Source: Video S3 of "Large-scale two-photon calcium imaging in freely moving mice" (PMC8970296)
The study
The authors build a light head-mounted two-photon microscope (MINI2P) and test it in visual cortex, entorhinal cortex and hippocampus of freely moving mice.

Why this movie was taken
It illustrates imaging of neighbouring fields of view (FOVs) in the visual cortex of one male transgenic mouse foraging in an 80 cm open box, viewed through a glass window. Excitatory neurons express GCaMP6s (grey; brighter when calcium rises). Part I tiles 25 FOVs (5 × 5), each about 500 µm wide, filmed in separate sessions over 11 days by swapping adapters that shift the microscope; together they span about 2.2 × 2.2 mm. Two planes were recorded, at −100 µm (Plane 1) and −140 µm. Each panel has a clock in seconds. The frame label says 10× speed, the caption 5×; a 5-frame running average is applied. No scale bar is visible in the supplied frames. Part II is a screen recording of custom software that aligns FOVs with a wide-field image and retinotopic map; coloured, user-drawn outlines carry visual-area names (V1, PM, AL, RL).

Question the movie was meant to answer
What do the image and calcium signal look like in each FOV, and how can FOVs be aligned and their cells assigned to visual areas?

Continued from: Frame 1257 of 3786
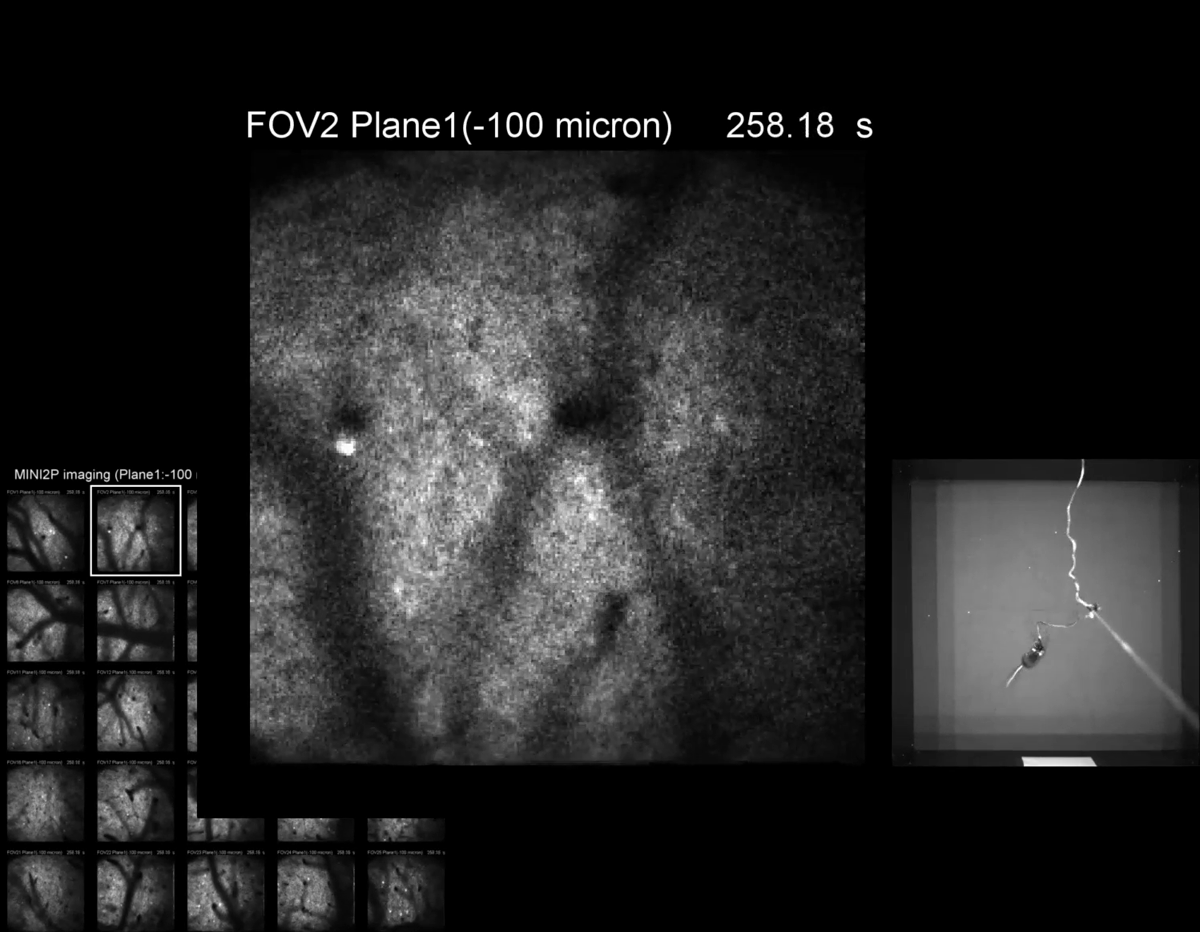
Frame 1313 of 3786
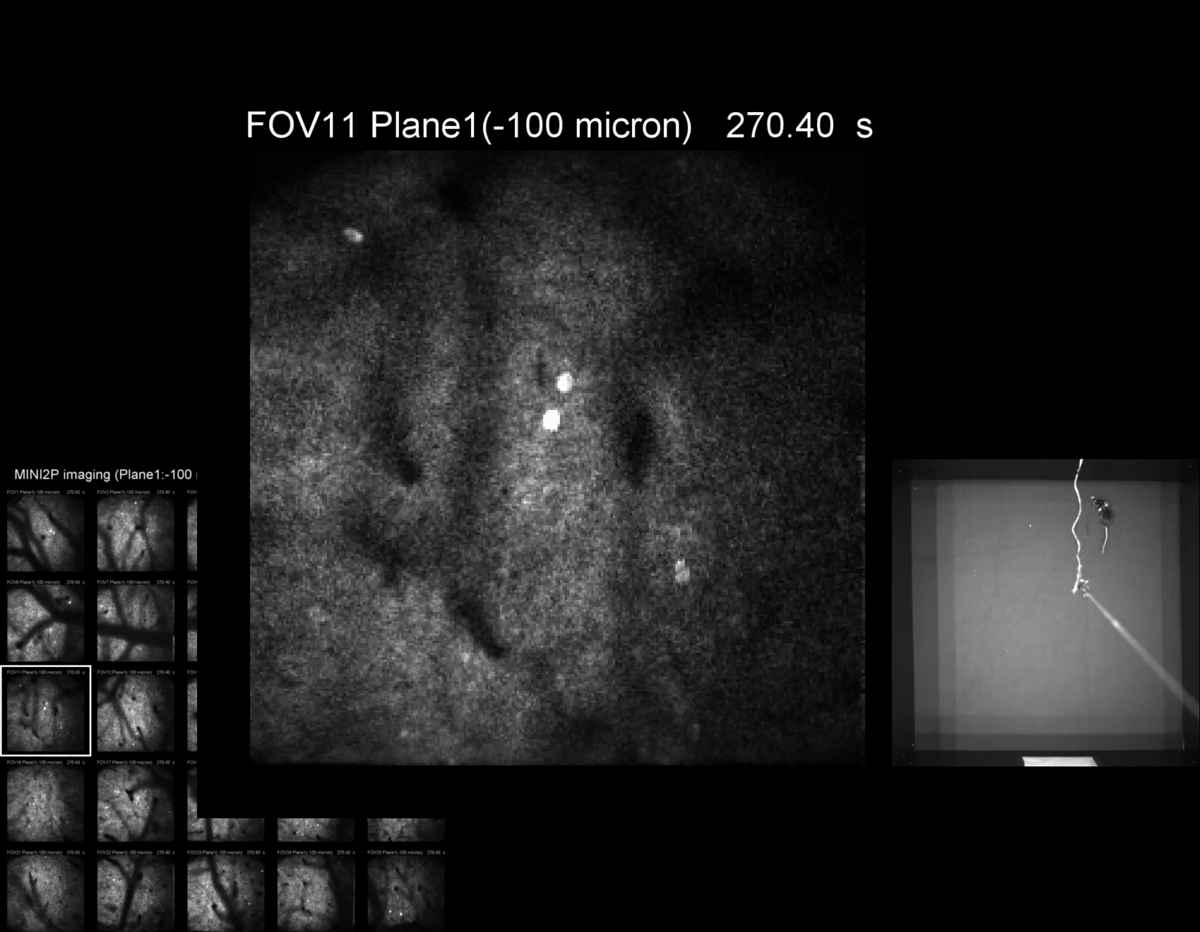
In FOV11, a different patch of visual cortex, excitatory neurons are also sparsely active: at 270.40 s two neighbouring somata dominate, with a smaller bright cell higher up and a fainter one beyond the elongated vessel shadow. In the small FOV11 view the pair is dim at about 264–266 s; the lower cell brightens by 267 s and both are bright by 269 s. They therefore brightened as calcium entered during firing, and high resting fluorescence is an unlikely explanation.

The pair lie only about 30 µm apart. They may share input, but in mouse visual cortex neighbouring cells often prefer different stimuli, so one moment of joint brightness is weak evidence. Both look filled rather than ring-like, probably because strong signal saturates the display, although sensor in the nucleus could look the same.

FOV11 came from another session, so the mouse's new position does not continue the FOV2 path, and one moment near a wall cannot link position to firing.

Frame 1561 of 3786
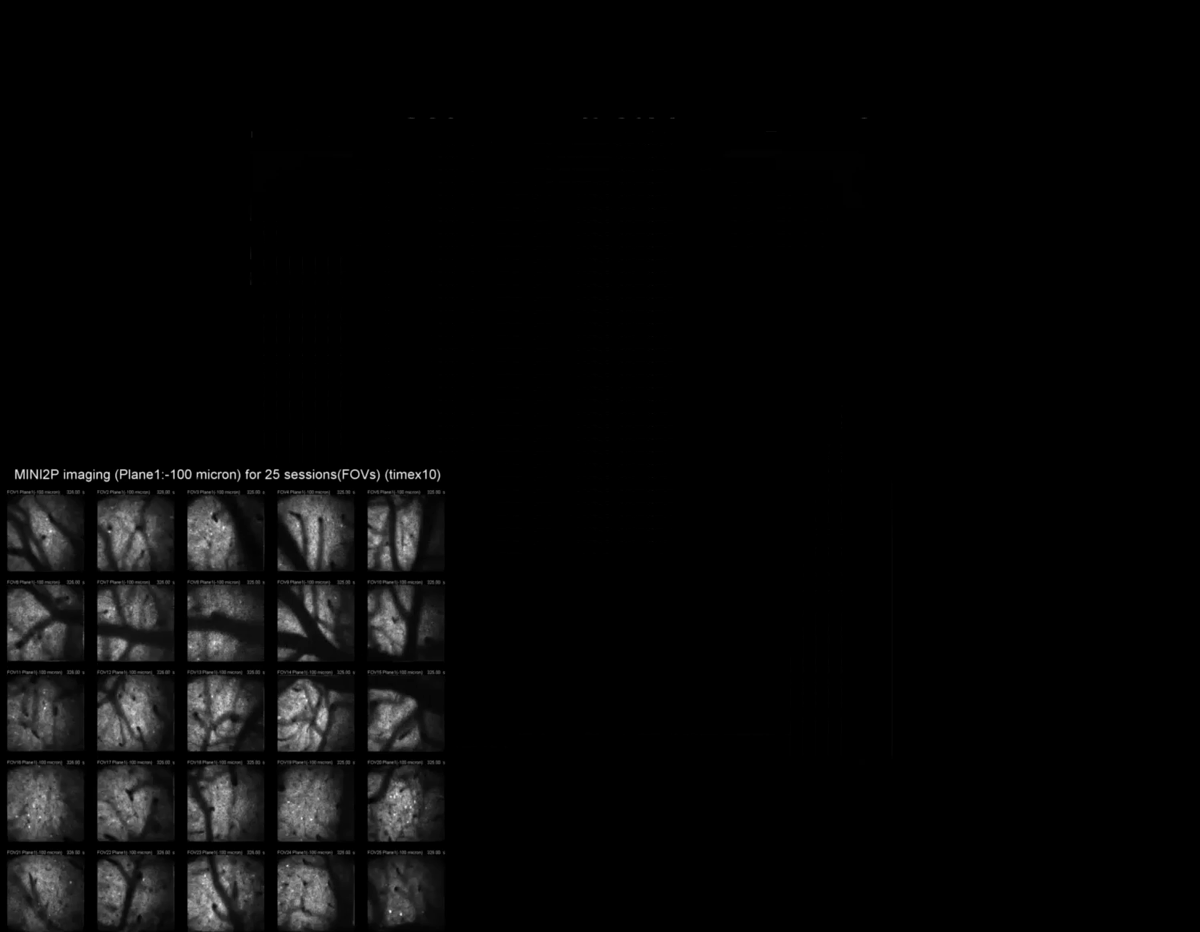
FOV11's neurons fire in separate, repeated bouts, and the bright pair is only partly coupled. The upper cell flashes near 270, 278 and 281 s and again at 313–316 s, each time while its lower neighbour is bright. The lower cell is active far more often, including long spells without it: it dims near 289–296 s, then is bright again at 297.7 s, when a different soma about 17 µm from the upper cell is active. The two therefore probably share some drive but not all of it.

Higher in the field, another pair about 20 µm apart also overlaps only in part. Both are bright near 276 and 284–286 s, but one fires alone at 272–273 s and the other alone at 298–302 s. The second of these cells rarely overlaps with a cell beside the vessel that is bright near 287–290 and 307–308 s; in under a minute this could be chance.

That cell lights up with the mouse in a corner and later well inside the box, so box position alone does not explain its firing. Vessels keep their places throughout. The final disappearance of FOV11 is a display fade, not calcium loss.

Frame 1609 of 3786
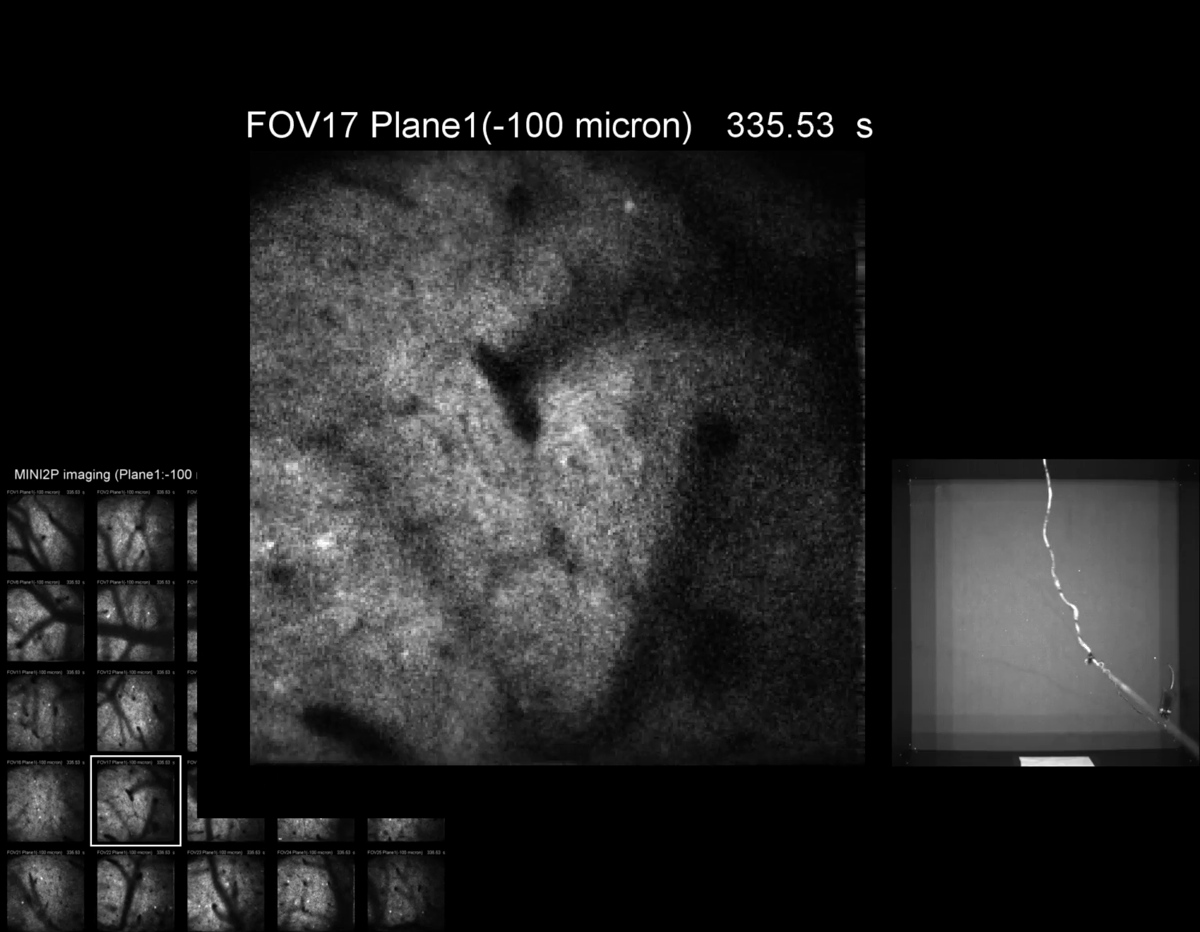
In FOV17, excitatory neurons are mostly quiet at 335.53 s. A small soma high in the field and two or so near the lateral edge stand out weakly from the diffuse glow of GCaMP6s-filled dendrites and axons. A single enlarged view cannot tell whether these cells are firing, finishing a slow decay or simply rich in sensor.

The short, sharp-edged dark wedge is probably a vessel at or near the focal plane. It meets a broad, blurred band, as expected if a surface vessel turns down into cortex there. Neuropil beyond the other broad shadow is also dim, probably from vessel shading or weaker light near the field edge, so fewer visible cells there need not mean less firing.

In the small views, FOV25's basal cells, bright at about 325 s, have dimmed by 335.53 s, consistent with another firing bout ending. FOV17's mouse appears to be near a corner, but one moment cannot link that position to quiet.

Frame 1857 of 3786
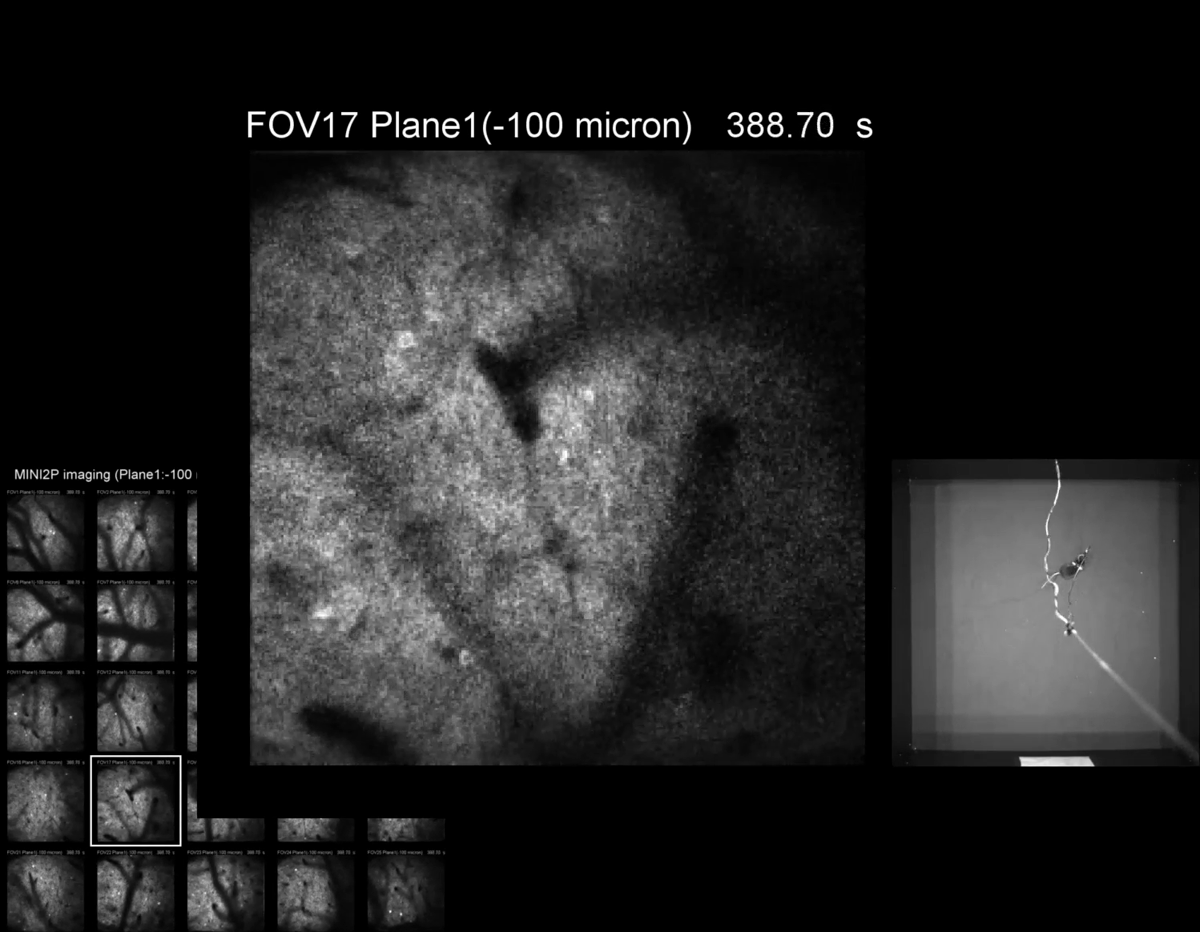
FOV17's neurons swing between busy and quiet moments, partly in step. At 353.7 s three somata dominate; by about 360 s many more are bright, including two of those three. That set dims by 370.5 s while a few others fire, and activity almost stops near 375 s. Many cells are bright again near 380 s, and few by 386–389 s. These swings are larger than independent cells would produce.

Two cells about 45 µm apart, beyond the diagonal vessel shadow, brighten together near 360 and 380 s and stay dim from about 366 to 376 s. A third cell more than 100 µm away follows much the same course. They could share input or a common drive such as running, arousal or moving visual scenes, though two main joint bouts are few. The vessel wedge stays in place throughout, which makes a focus shift unlikely.

Box position alone again fails to predict firing: with the mouse staying in one corner, some cells fire at 370–373 s but almost none at 375 s; the field is then busy while the mouse is still near that side, and quiet mid-box.

A soma beside the wedge now looks like a ring, suggesting sensor-free nuclei; this modestly supports display saturation for FOV11's filled cells.

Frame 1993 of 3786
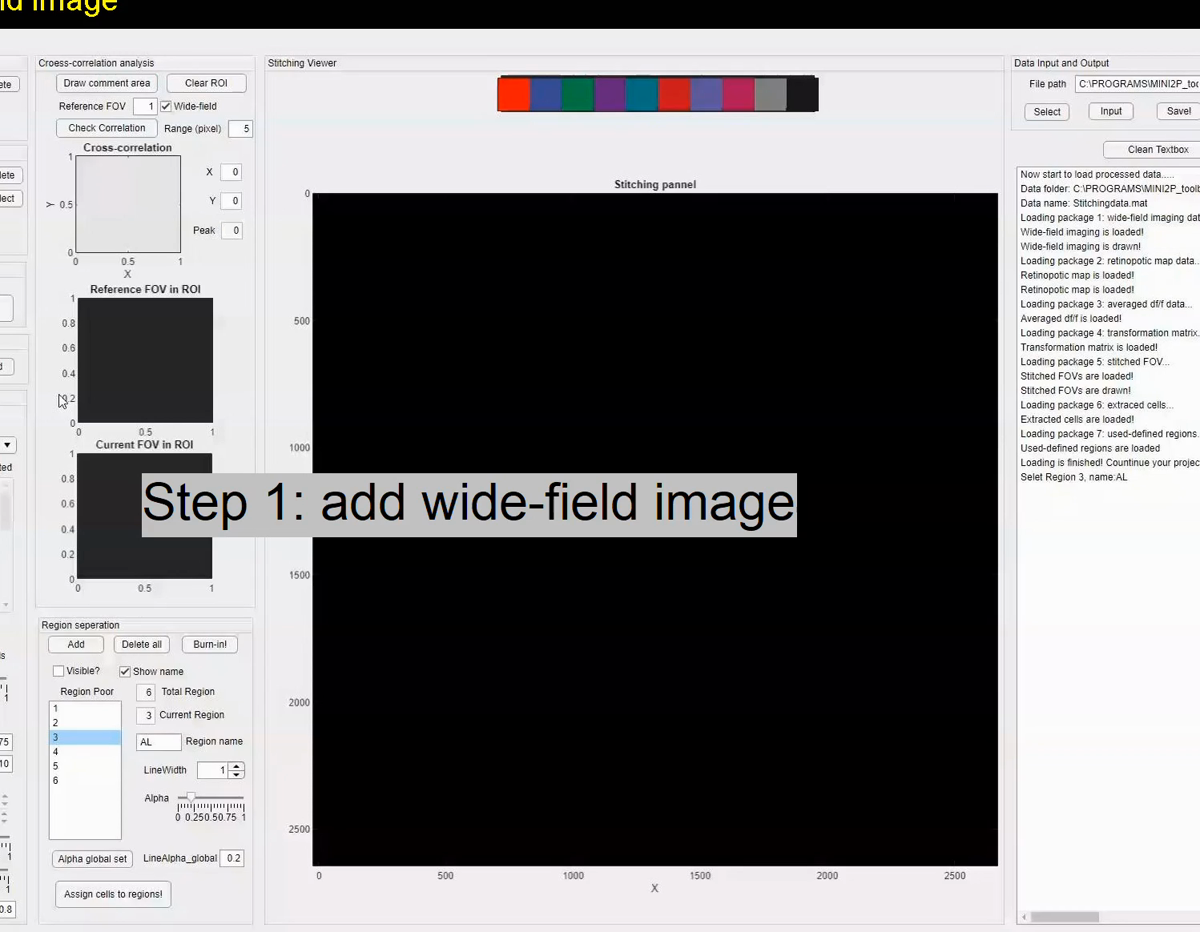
No neurons are shown over this interval. FOV17's recording ends at 388.7 s, and the movie turns to placing neurons in visual areas, so the empty stitching panel says nothing about firing.

Anatomy matters here because mouse visual cortex is a set of areas, each with its own map of the visual field. In other work, borders are found where the mapped direction reverses, so two neurons a few tens of micrometres apart can belong to different areas. The somata themselves do not reveal this, so the cells followed in FOV2, FOV11 and FOV17 still have no area identity.

The first step is adding a wide-field image, which probably supplies the surface vessel tree as the common landmark. The log lists a retinotopic map, stitched FOVs, extracted cells and six user-defined regions as already loaded, with the selected one named AL, the anterolateral area. The sequence therefore probably replays a finished alignment, with borders that depend on both the map and human judgement.

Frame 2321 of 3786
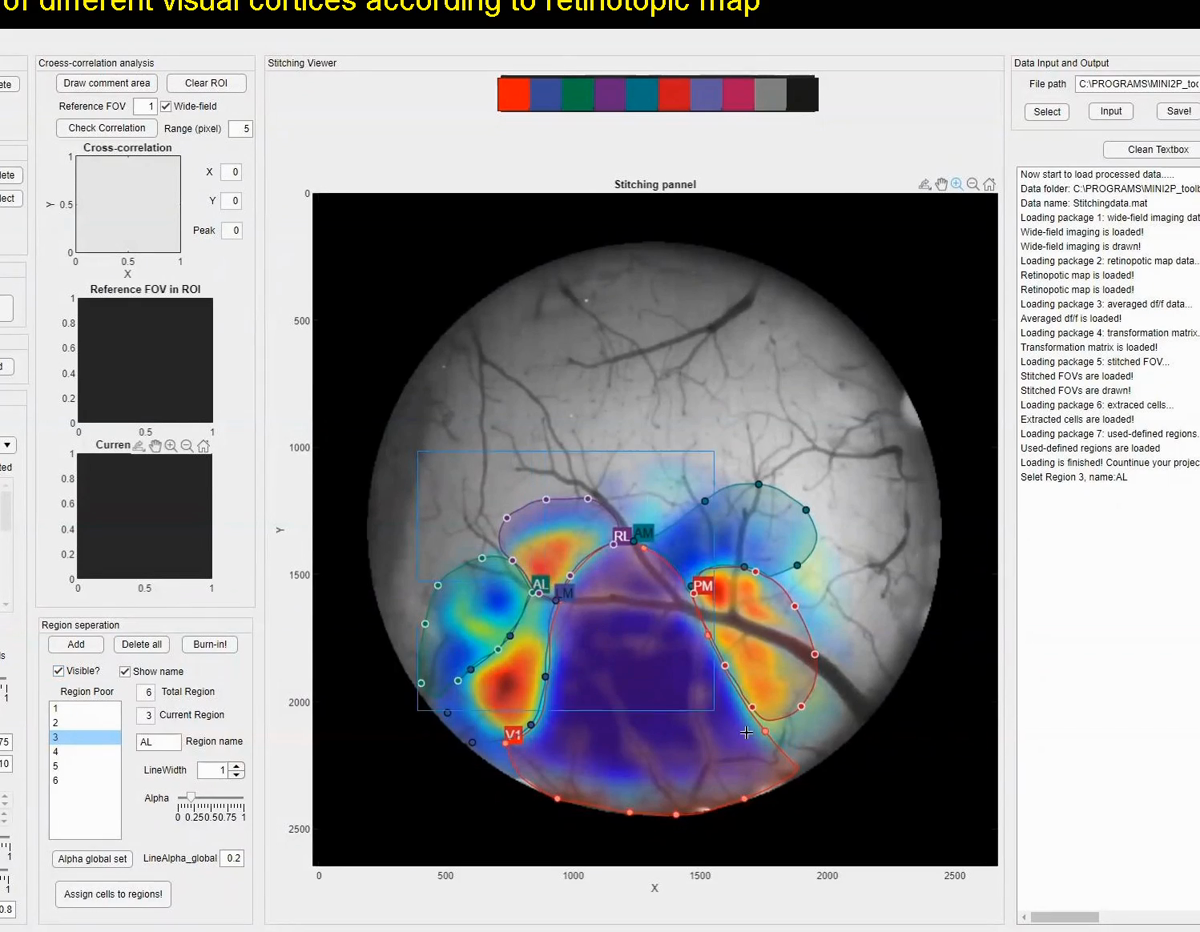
Visual cortex is now divided into areas by how its neurons map visual space; no firing is shown here. The wide-field image reveals the surface vessels, dark because haemoglobin absorbs light. The map laid over it looks like a visual-field sign map: V1 is one broad domain, flanked by opposite-signed patches in LM, RL and PM, while AL and AM share V1's sign. In other mice each area likewise holds one map and appears as a single positive or negative patch, in a stereotyped arrangement (PMC5218535), because neighbouring areas probably mirror each other's map and the sign flips at their shared border.

The six outlines appear together when made visible, supporting a replayed alignment. V1's outline follows the sign changes well, but those of LM and AL take in mixed signs, and smooth transitions leave border neurons uncertain.

The great vessel trunk crosses V1 and PM without respecting their border, so vessels help register images but do not define areas. It thickens medially and posteriorly as branches join, suggesting a draining vein. Whether it is the trunk seen in FOV6–9 remains unproven.

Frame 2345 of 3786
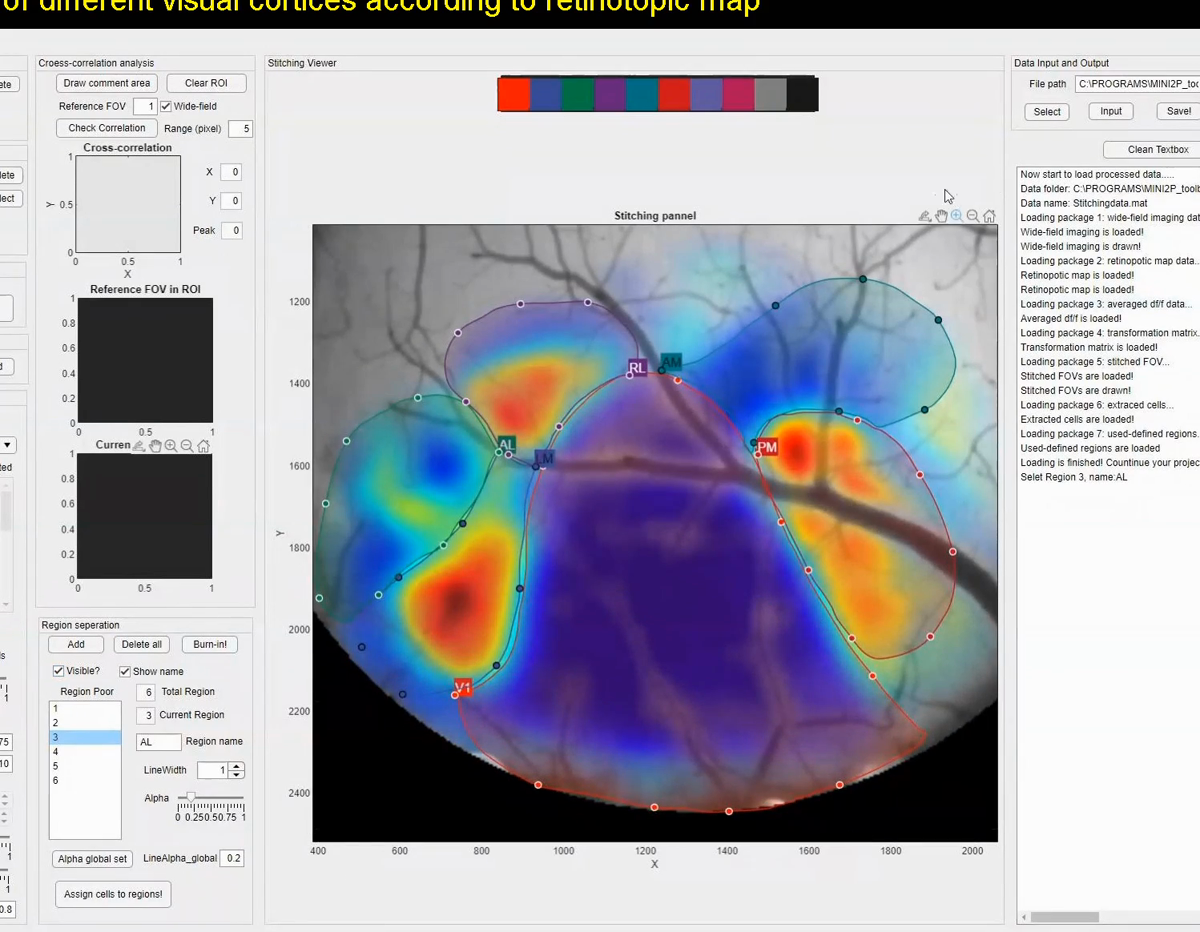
The cortex itself does not change here. The display zooms in on the same still image of the visual areas, so the enlargement reports neither firing nor a shifting border.

The closer view does show where vessels may distort the map. PM's strong sign signal splits into lobes on either side of a tributary running down from AM, and it weakens again along the trunk that vessel joins. Haemoglobin probably absorbs light there and degrades the mapping signal, so the lobes need not be separate areas. A real irregularity in PM's map is also possible.

The AL outline encloses a patch sharing V1's sign, a weaker band and another patch farther out, while LM's outline extends laterally beyond its opposite-signed core. In other work each area shows up as a single sign patch (PMC5218535), so neighbouring lateral areas may be partly included, and neurons there would have less certain area labels than those deep within V1.

